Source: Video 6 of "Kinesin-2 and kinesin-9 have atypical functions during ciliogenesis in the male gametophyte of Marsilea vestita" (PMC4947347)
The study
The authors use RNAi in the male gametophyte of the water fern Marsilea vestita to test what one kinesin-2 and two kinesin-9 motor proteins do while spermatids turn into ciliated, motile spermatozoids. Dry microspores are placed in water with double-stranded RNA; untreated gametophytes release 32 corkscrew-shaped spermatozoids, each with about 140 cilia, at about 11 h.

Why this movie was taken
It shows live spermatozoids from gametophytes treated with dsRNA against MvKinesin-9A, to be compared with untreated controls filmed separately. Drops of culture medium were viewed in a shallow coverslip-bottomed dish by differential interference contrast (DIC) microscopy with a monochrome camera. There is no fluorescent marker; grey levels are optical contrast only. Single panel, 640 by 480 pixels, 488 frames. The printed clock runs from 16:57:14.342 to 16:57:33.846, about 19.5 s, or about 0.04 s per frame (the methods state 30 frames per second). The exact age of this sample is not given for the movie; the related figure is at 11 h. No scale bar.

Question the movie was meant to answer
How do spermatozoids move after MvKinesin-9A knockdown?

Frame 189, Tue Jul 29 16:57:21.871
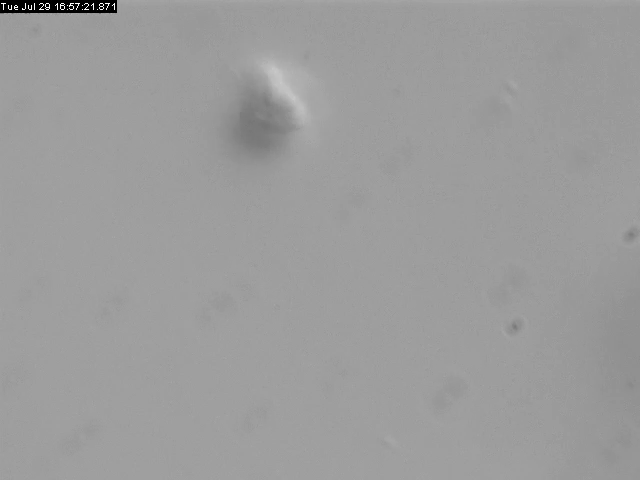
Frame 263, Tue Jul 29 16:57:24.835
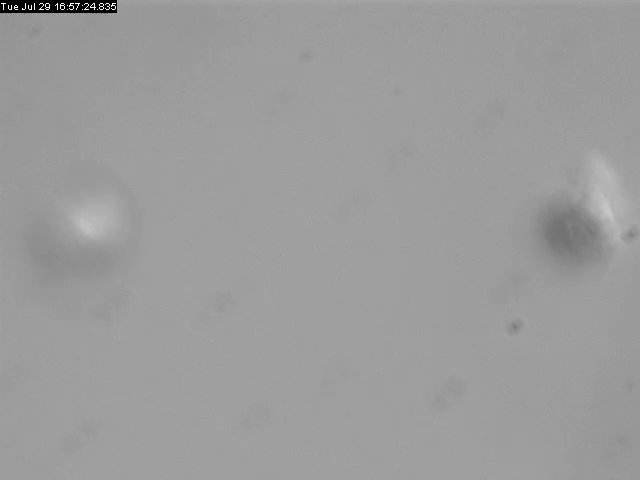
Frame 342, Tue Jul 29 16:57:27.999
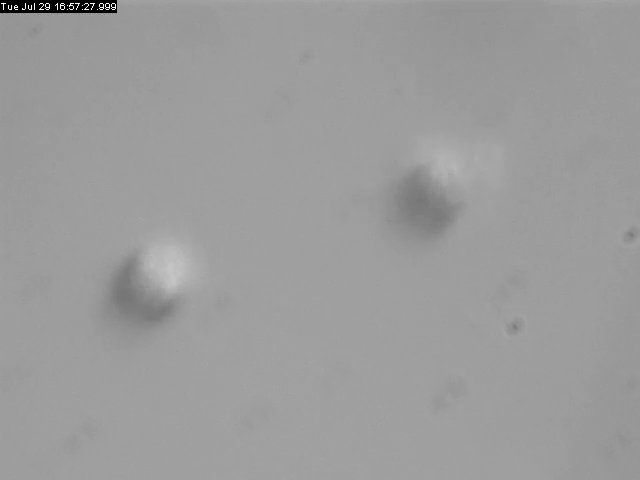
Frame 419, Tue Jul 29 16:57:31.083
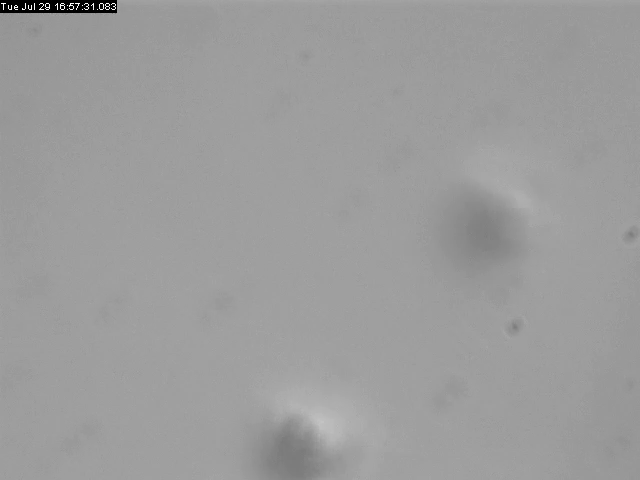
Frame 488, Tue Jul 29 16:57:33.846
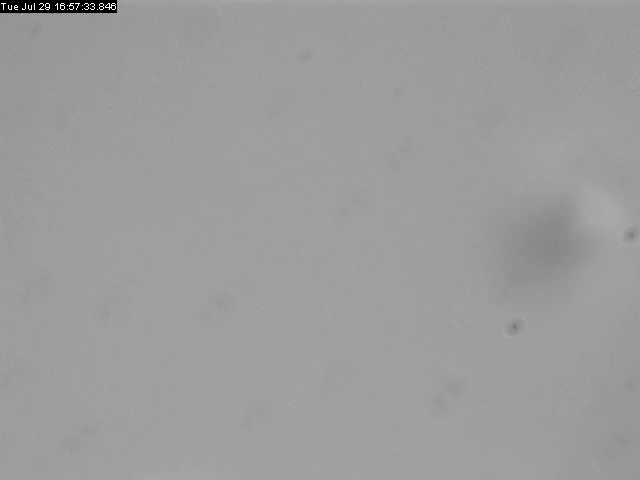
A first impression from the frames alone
Loop period stays near 0.6-0.7 s while loop size and in-plane speed vary between cells. Seen: kymograph passages fall near frames 327, 345, 361, 376, 392 and 410, about 15-18 frames apart. The earlier notes give 0.64-0.65 s for loops ranging from about 1.5 by 2 to 2 by 3 body widths, with in-plane speeds differing about twofold. Inference: angular rate is the conserved quantity and path radius varies with thrust or with how far the force lies off axis. The period is close to the roughly 0.7 s spin cycle noted for the untreated cell, so the knockdown may leave the rotation rate intact and uncouple it from the path. Caution: several notes used 0.64 s windows, which could bias single-loop values; the kymograph does not depend on them.

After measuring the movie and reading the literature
Misbuilt fern sperm loop at a near-steady rhythm
In one movie, a few fern sperm made with less kinesin-9A motor protein swim in loops that all turn the same way and take about 0.68 seconds each although loop size varies about twofold, close to the time one normal sperm takes to spin once.

The authors describe fern sperm made without enough kinesin-9A as spinning and flipping in a disorganised way. Tracking shows something more regular. What cannot be tested here comes first: height, thrust and ciliary beating are not visible, and only one untreated swimmer was filmed, on another day and apparently still in an envelope.

What is seen. Cells travel in open loops, all in one sense: 19 of about 19 independent loops, in six track segments from two to six cells. Two cells, E and F, supply 12 of 17 loops at one marker. A loop takes 0.67-0.68 s on average, spread 8-11%, while radius varies 2.3-fold and in-plane speed 2.4-fold. The first reader's kymograph passages are real, but all six come from cell E, so they compare no cells. Fixed-window bias is not the cause, since free-period fits agree.

Is period independent of size? Nearly, in the pooled data: log-log slope 0.10-0.24, where fixed swimming speed would give 1. E and F differ 1.4-fold in radius but 4% in period. Within cells the picture is weaker: F gives 0.34 (0.08 to 0.75), so its larger loops do take longer; E gives 0.70 (0.22 to 1.71), too narrow a size range to decide.

What sets the rhythm? The cell's image repeats every 16-17 frames, though focus may contribute. Coil pattern follows loop phase in two of three stretches and points roughly ahead for part of the loop; an earlier coil test failed. The untreated cell's image repeats every 17 frames. A 9B cell matched only weakly. Wide loops at this rhythm were absent in three of three cells tracked in other movies. Shared flow is excluded: E and F move oppositely at first and together later.

The likeliest account, inferred, is helical swimming with thrust well off the rotation axis: each body turn makes one loop, and stronger transverse thrust makes it wider. Rotation then times the path; it is not uncoupled from it, as first proposed. A nearby surface could still set the shared sense, and ordinary free sperm might behave alike.

The paper shows scattered cilia and basal bodies in fixed knockdown cells (Figs 3, 5, 6), a plausible cause not tested in these swimmers, and the figures and passages read give no period or radius. The principle is known: Chlamydomonas rolls at a constant 1-2 Hz and slight force asymmetry makes a helix. What is added is a measured rhythm in a few misbuilt fern sperm.

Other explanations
1. Surface-induced circling or surface-oriented helix. FOR: one turning sense in 19 of about 19 loops, little drift. AGAINST: sharpness varies with loop phase in 2 of 3 stretches, so the motion is not simply flat; no wide loops in 3 of 3 other tracked cells. Height was not measured. About 25%, also possible as a contributor.
2. Fixed speed with period proportional to radius. Pooled slope and cell F exclude it; cell E (n=5) does not. About 5%.
3. Tracking, window or kymograph artefact. Peak timing, free-period fits and kymograph agree. About 3%.
4. Shared flow or stage motion. The draft's 'fixed debris' argument is withdrawn: the specks recur in the other movies at nearly the same place (static-pattern correlation 0.2-0.7), so they are probably on the optics, and my debris-drift test failed. Better test: velocities of E and F, filmed together, correlate -0.78 at frames 328-346 and +0.60 at 385-408, so one common motion cannot drive both; slightly different rhythms can. About 2%.
5. Not a knockdown effect: ordinary free sperm might loop like this. The single untreated swimmer spins largely in place within a clear wall-like envelope. Untested; about 30%, and compatible with the helix reading.

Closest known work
Nearest opened: PMC7617974, Cortese & Wan 2021 (passages): Chlamydomonas rolls at a constant 1-2 Hz and a slight force asymmetry turns straight rolling into a helix. Same principle and similar rate; differs in organism, two flagella, largely a model. Left as new: only the measured rhythm and loop sizes in a few fern sperm with misplaced cilia.
PMC4947347 (opened, source): same movie, spinning described, nothing measured in passages read.
PMC7616083 (opened, passages): choanoflagellate colonies; off-centre beating gives helices of radius v_omega/omega_0. Same kinematics, not sperm.
PMC8187229 (opened, passages): simulated multiciliated sphere; helix radius from speed, tilt and circling frequency; circling and spinning frequencies need not be equal.
PMC8531007 (opened, passages): Tetrahymena; strokes produce coupled translation and rotation and a helix.
PMC5308837 (abstract only): chiral shape and helical swimming in trypanosomes.
No paper measuring rotation of fern sperm surfaced; the search covers open titles and abstracts only.

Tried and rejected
A check gave no output; rerun as a check. First coil-against-heading test uninformative; loop-phase version passed in 2 of 3 stretches. Debris-drift test failed: 9 usable frames, MAD 13 px, and the specks are probably on the optics. Position autocorrelation: no fast loop in 9B or Rapunzel; Rapunzel image gave no 17-frame peak, so that measure does not establish whether it rotates. Monster crops: no peak. Windows across edges or encounters inflate period (track 15 from frame 271: 29 frames; excluded by fit error). Tracks 13 and 15 duplicate one cell near 247-270. Track identity after about frame 441 uncertain. Withdrawn from the first draft: '76 of 76 cycles' and 'debris stays still'.

